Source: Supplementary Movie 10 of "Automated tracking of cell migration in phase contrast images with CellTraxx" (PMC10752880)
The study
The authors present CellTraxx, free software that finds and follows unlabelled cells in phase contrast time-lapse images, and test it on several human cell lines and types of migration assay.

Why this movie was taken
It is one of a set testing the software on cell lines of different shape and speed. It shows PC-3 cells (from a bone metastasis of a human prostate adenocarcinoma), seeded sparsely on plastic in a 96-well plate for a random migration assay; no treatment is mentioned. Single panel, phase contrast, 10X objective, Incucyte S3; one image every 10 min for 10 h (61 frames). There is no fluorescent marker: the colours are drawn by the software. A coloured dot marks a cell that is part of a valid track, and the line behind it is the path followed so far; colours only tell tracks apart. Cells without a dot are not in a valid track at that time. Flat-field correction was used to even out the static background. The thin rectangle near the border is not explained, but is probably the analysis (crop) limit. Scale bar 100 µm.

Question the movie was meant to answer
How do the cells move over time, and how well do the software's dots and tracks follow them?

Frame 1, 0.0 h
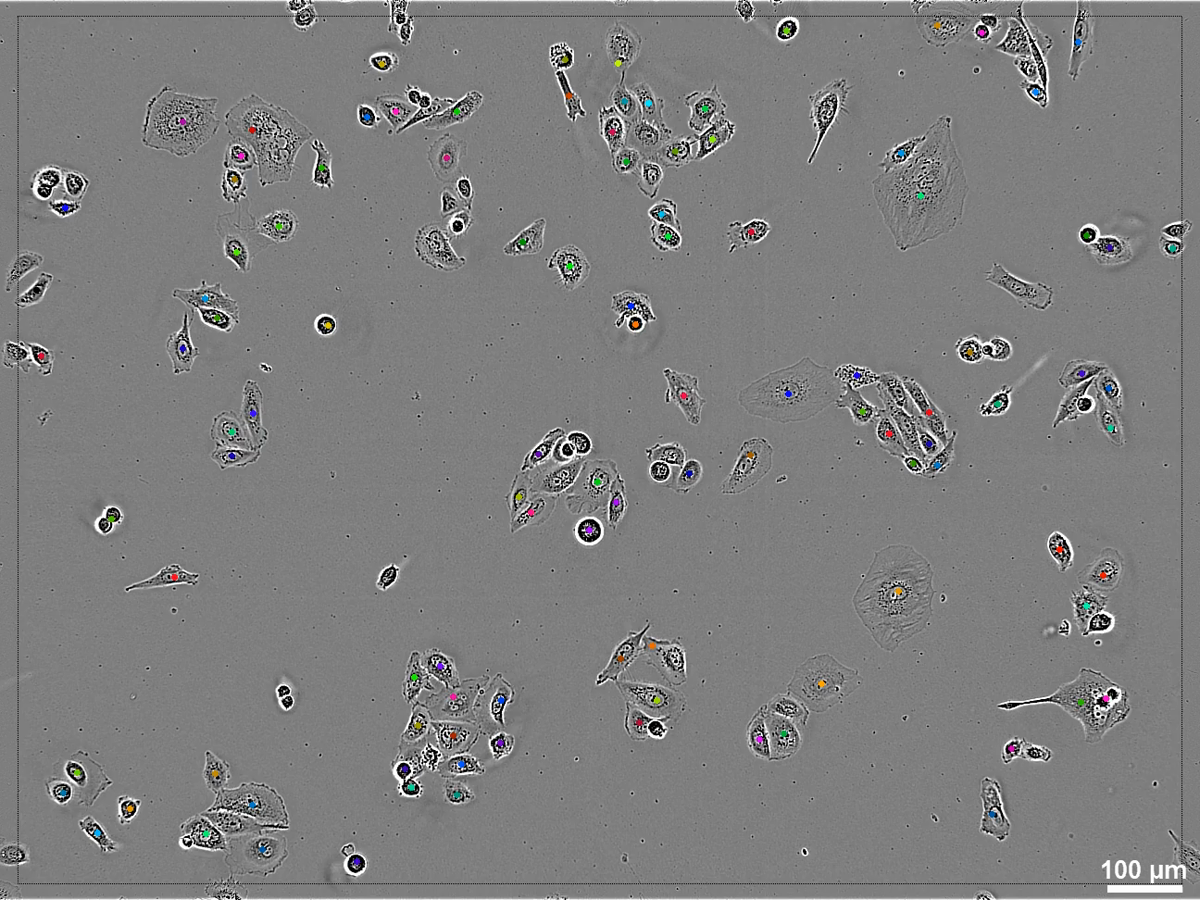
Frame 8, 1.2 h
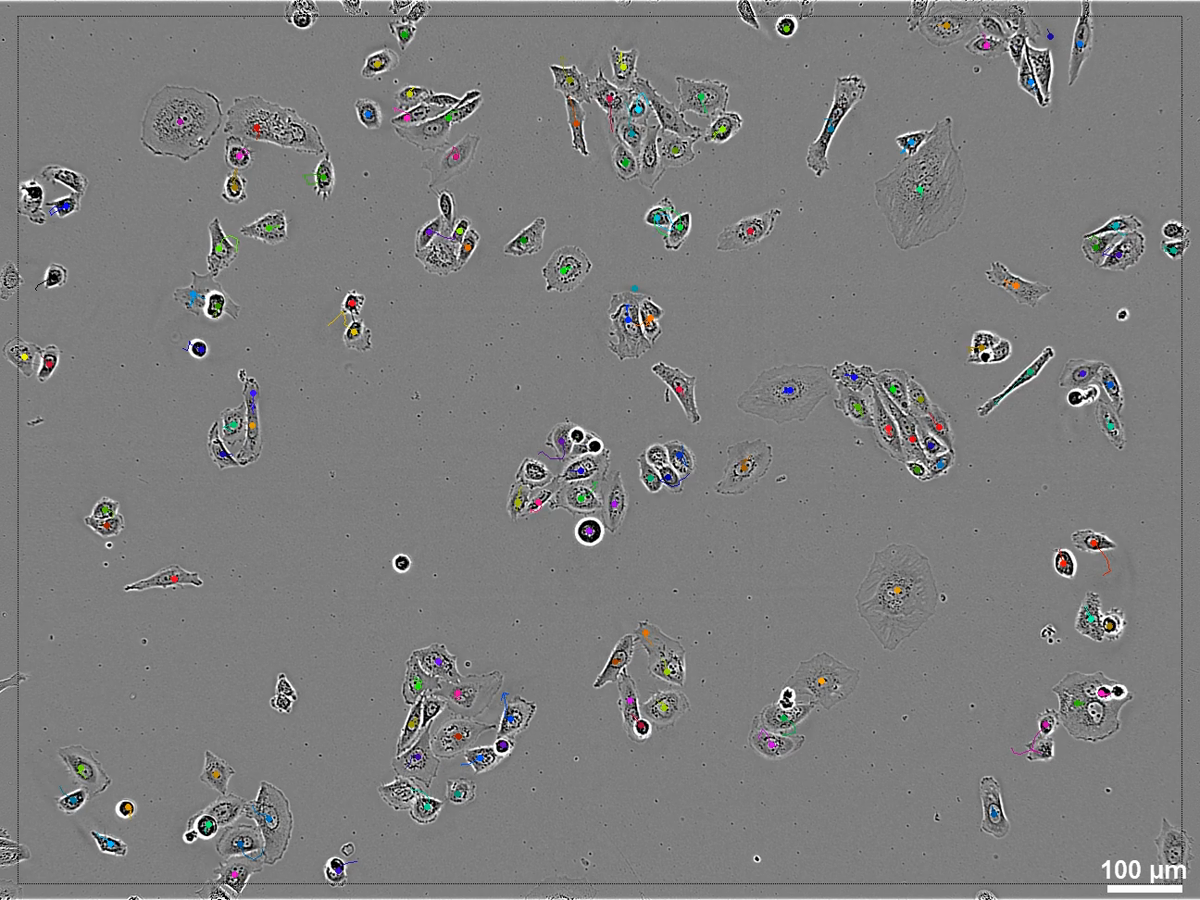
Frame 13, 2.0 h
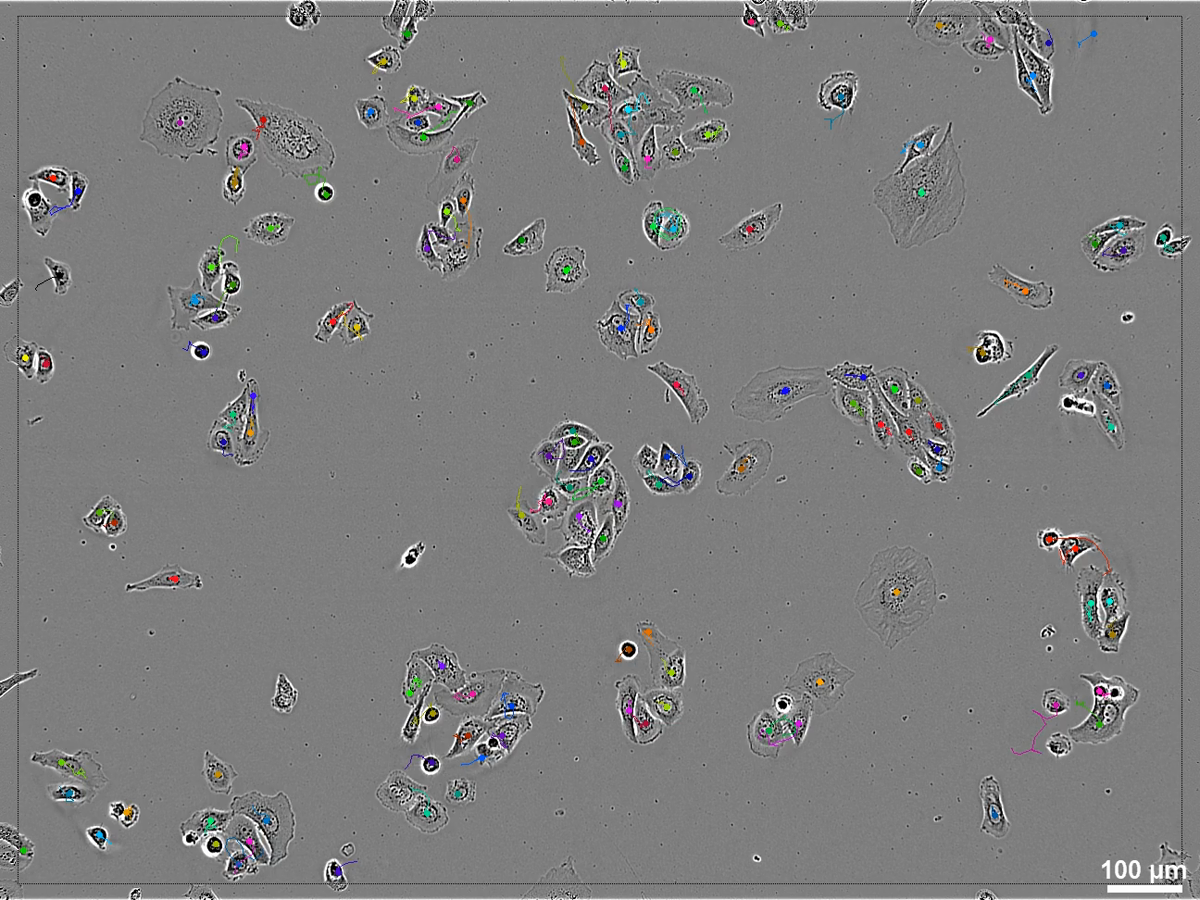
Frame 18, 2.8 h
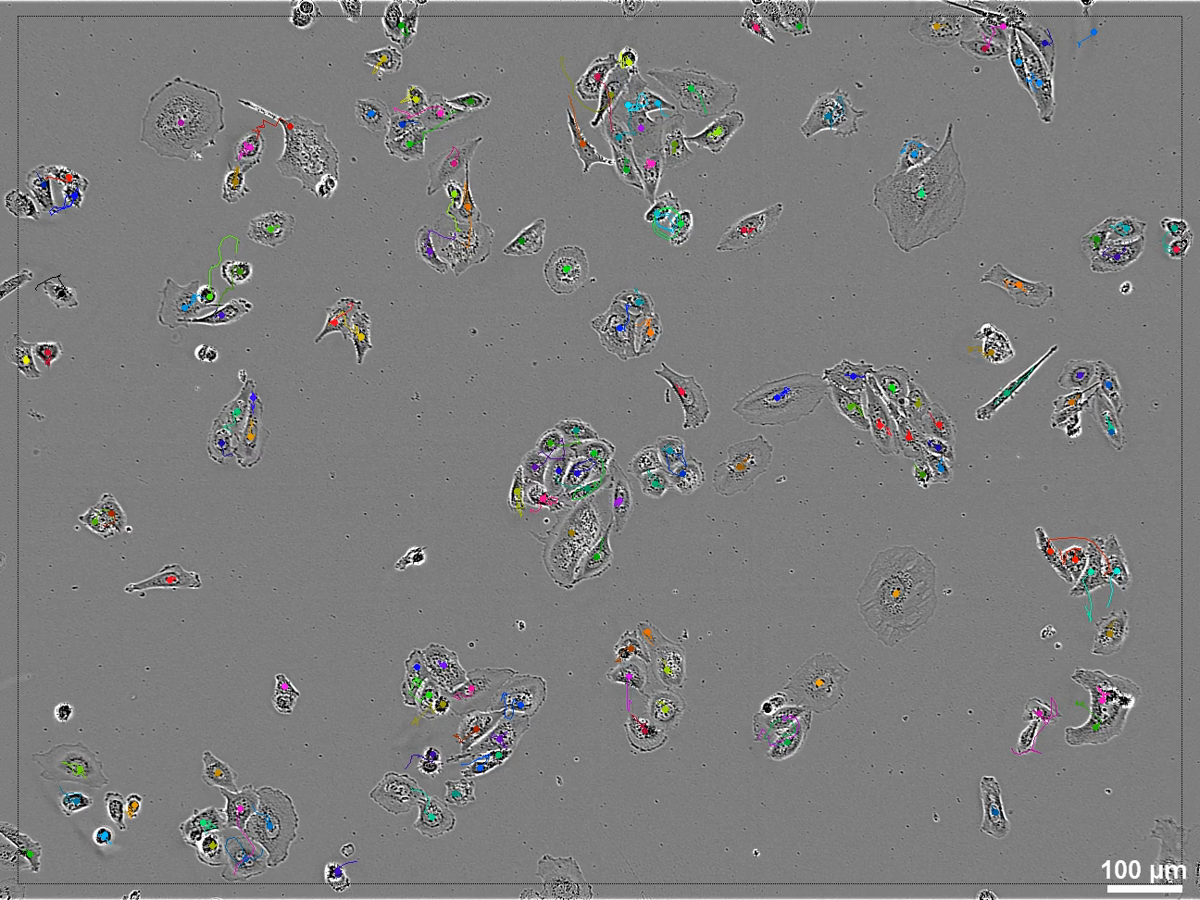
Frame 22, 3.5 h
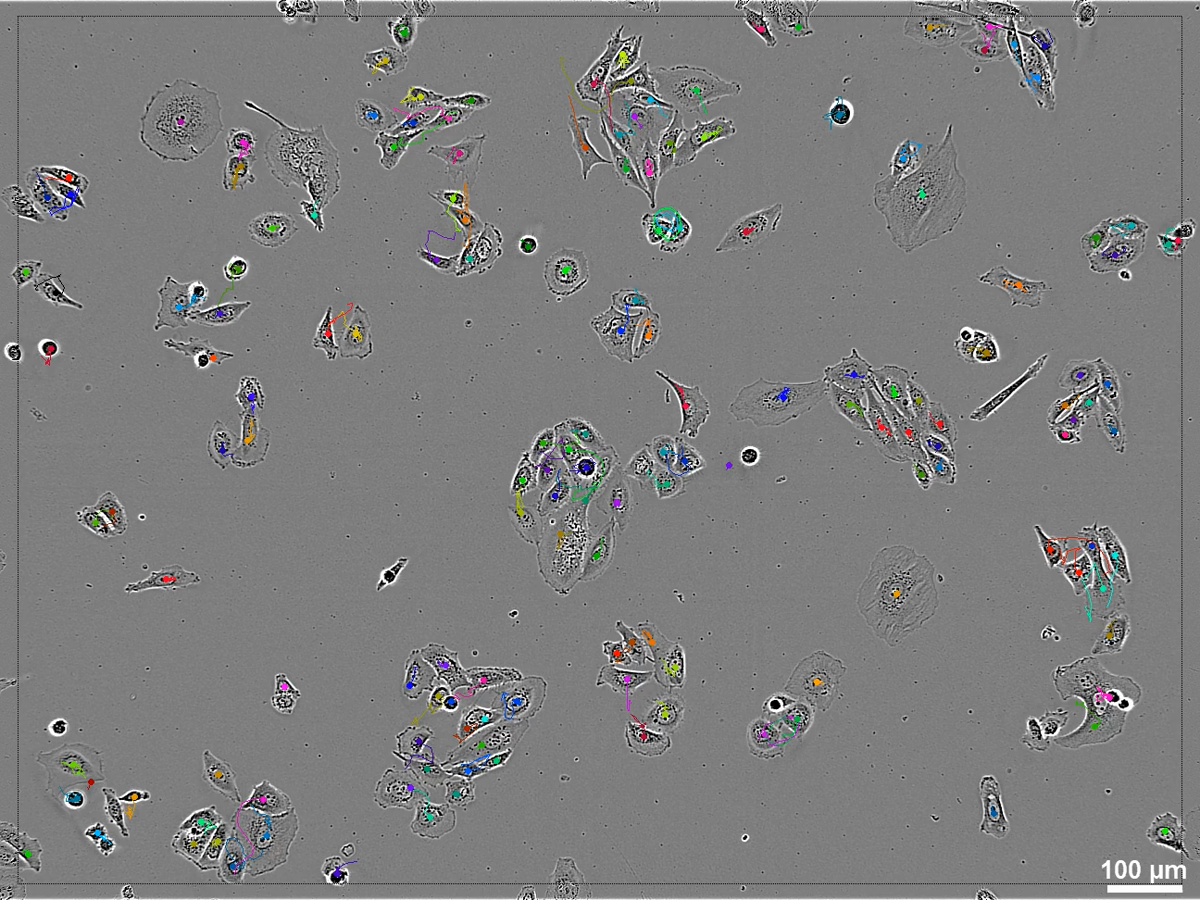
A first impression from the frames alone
A three-way division is followed by apparent merging of two of the three daughters. Seen: a sphere visibly larger than the other mitotic spheres stays round from frame 1 for more than an hour. It cleaves in one step into three bodies at about 1.3 h. The three flatten by 1.7 h, and two outlines at 2.5 h become one broad granular cell by 2.8 h. Known: multipolar spindles occur in tumour lines, often in cells that are already tetraploid, and PC-3 sublines contain multinucleate giants. Inference: the large size and long rounding suggest that the mother was already polyploid. Incomplete abscission of one furrow, rather than true fusion, would explain why two sisters rejoin. If so, one event yields a small daughter and a new giant together, which bears on how giants arise in an untreated culture.

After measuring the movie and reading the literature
Cell splits in three, then two sisters rejoin
In one film of untreated prostate cancer cells, a single outsized round cell split into three daughters, and within about an hour the two larger ones lost the visible border between them and then behaved as one giant cell beside their smaller sister.

What cannot be tested comes first: there is no membrane, nuclear or spindle label, so the cause of the rejoining, the ploidy of the mother and the nuclei of the product are open. What follows is one event in one recording.

The first reader's event is there. In Movie 10 an isolated sphere stays round from the first frame for at least 70 minutes. Its dark interior is about 31 µm across against about 20 µm for the other round cells measured, a volume difference of roughly fourfold. Between frames 8 and 9 it cleaves into three lobes radiating from one point, with empty plastic around them, so the third body is a daughter and not a neighbour. The spreading daughters are unequal: about 1500, 1180 and 480 µm² at 1.67 h.

All three sister borders are bright in frames 11-15. Then the one between the larger two fades: seam brightness falls from 180-205 to 159 in frames 16-17, inside the range found within cytoplasm (134-162), while the borders with the small sister stay at 172-197. Later values for the lost border, 158-172, sit at or slightly above that range, and at frame 20 it equals one kept border. A second measure did not separate the borders at all. By eye the case is stronger: from frame 18 there is one outline and one field of granules, which turns and moves as a unit for over seven hours. Movie 11, the same recording processed differently, agrees.

The interpretation is partly supported. I put 0.85 on the two bodies having become one cell. In the one example of overlapping daughters found, in Movie 15, they separated again within a few frames. Failed cytokinesis is the likeliest cause, because only sisters joined and they did so soon after division; true fusion remains possible. A polyploid mother is suggested by size alone, and other large round cells divided in two or not at all. None of 18 other round cells inspected in this movie and Movies 15 and 16 gave a clear second case; two were ambiguous.

The paper does not discuss it in its text or in the figure of this experiment, Fig. 4e.

The literature already holds the sequence. Asbestos-treated cells divide in three and then fuse to leave two; confined HeLa daughters re-fuse; spontaneous tripolar mitosis in untreated MCF10A gives polyploid progeny through failed cytokinesis. What is left as new is an untreated, label-free PC-3 example: a good illustration, not a new phenomenon. Histone and membrane labels on oversized round cells would separate regression, fusion and overlap.

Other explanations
1. True fusion of two separated sisters. For: a bright border along the contact in frames 11-15. Against: only sisters join, soon after division. Not excludable in phase contrast: about 0.2.
2. Overlap or a flattened border, cells still separate. For: no membrane label; seam values slightly above the null in frames 18, 20, 21 and equal to a kept border at frame 20; two software dots in Movie 11, frames 21-24. Against: one outline and granule field for over 7 h; in the single overlap example found (Movie 15, 470,410) the daughters separated again by about frame 38: about 0.13.
3. Third body is a neighbour. Against: isolated sphere in frame 8, three lobes from one point in frame 9: under 0.02.
4. Apoptotic fragmentation. Against: all three bodies spread and the products persist: under 0.01.
5. Software or frame artefact. Against: same in Movie 11, no repeated frames: under 0.01.

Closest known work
Nearest: PMC4891019 (opened): asbestos-treated RPE-1/LC-HK2; 'cell division in three cells followed by cell fusion generating two daughter cells, which could finish cytokinesis properly' (Fig. 3F). Same sequence; treatment and line differ. What is left as new here is only an untreated, label-free PC-3 example.
PMC3382600 (opened): HeLa under confinement; tri- and tetra-daughter divisions whose daughters sometimes 're-fuse'. Differs in confinement and line.
PMC13325660 (opened): spontaneous tripolar mitosis in untreated MCF10A (about 1-2% multipolar), polyploid progeny attributed to cytokinesis failure. Differs in line; it cites spontaneous cases in glioblastoma (not opened).
PMC6721694 (opened): heat-stressed MGC-803/MCF-7; multipolar division, cytokinesis failure, fusion.
PMC2289843 (opened): chromosome segregation and long metaphase in multipolar tumour mitoses; no rejoining in passages read.
PMC5355243 (opened): asbestos; tripolar division of binucleated cells, bridge regression.
PMC9957731 (opened): giant cancer cells in ovarian organoids by other routes.

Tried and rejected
Minimax barrier height came out uninformative: it did not separate the kept borders from the lost one, and it is reported as not supporting the claim. The straight-seam measure with control and null was designed afterwards, with hand-placed seeds, on one event. Segmentation at frames 12-13 leaked or clipped; only frame 11 areas are used. The round-cell detector misses many cells (and some target frames), so no frequency is given. Other large spheres: Movie 15 (265,141), 21.2 px, rounds and moves without dividing in view; Movie 15 (820,446), (429,450), (104,444), (470,410) and Movie 16 (752,472) look like two-way divisions; Movie 16 (893,465) shows no normal division in frames 1-31. Ambiguous and not counted: Movie 15 (120,310), frames 32-34, and main (790,35), a division at the crop line whose border faded.

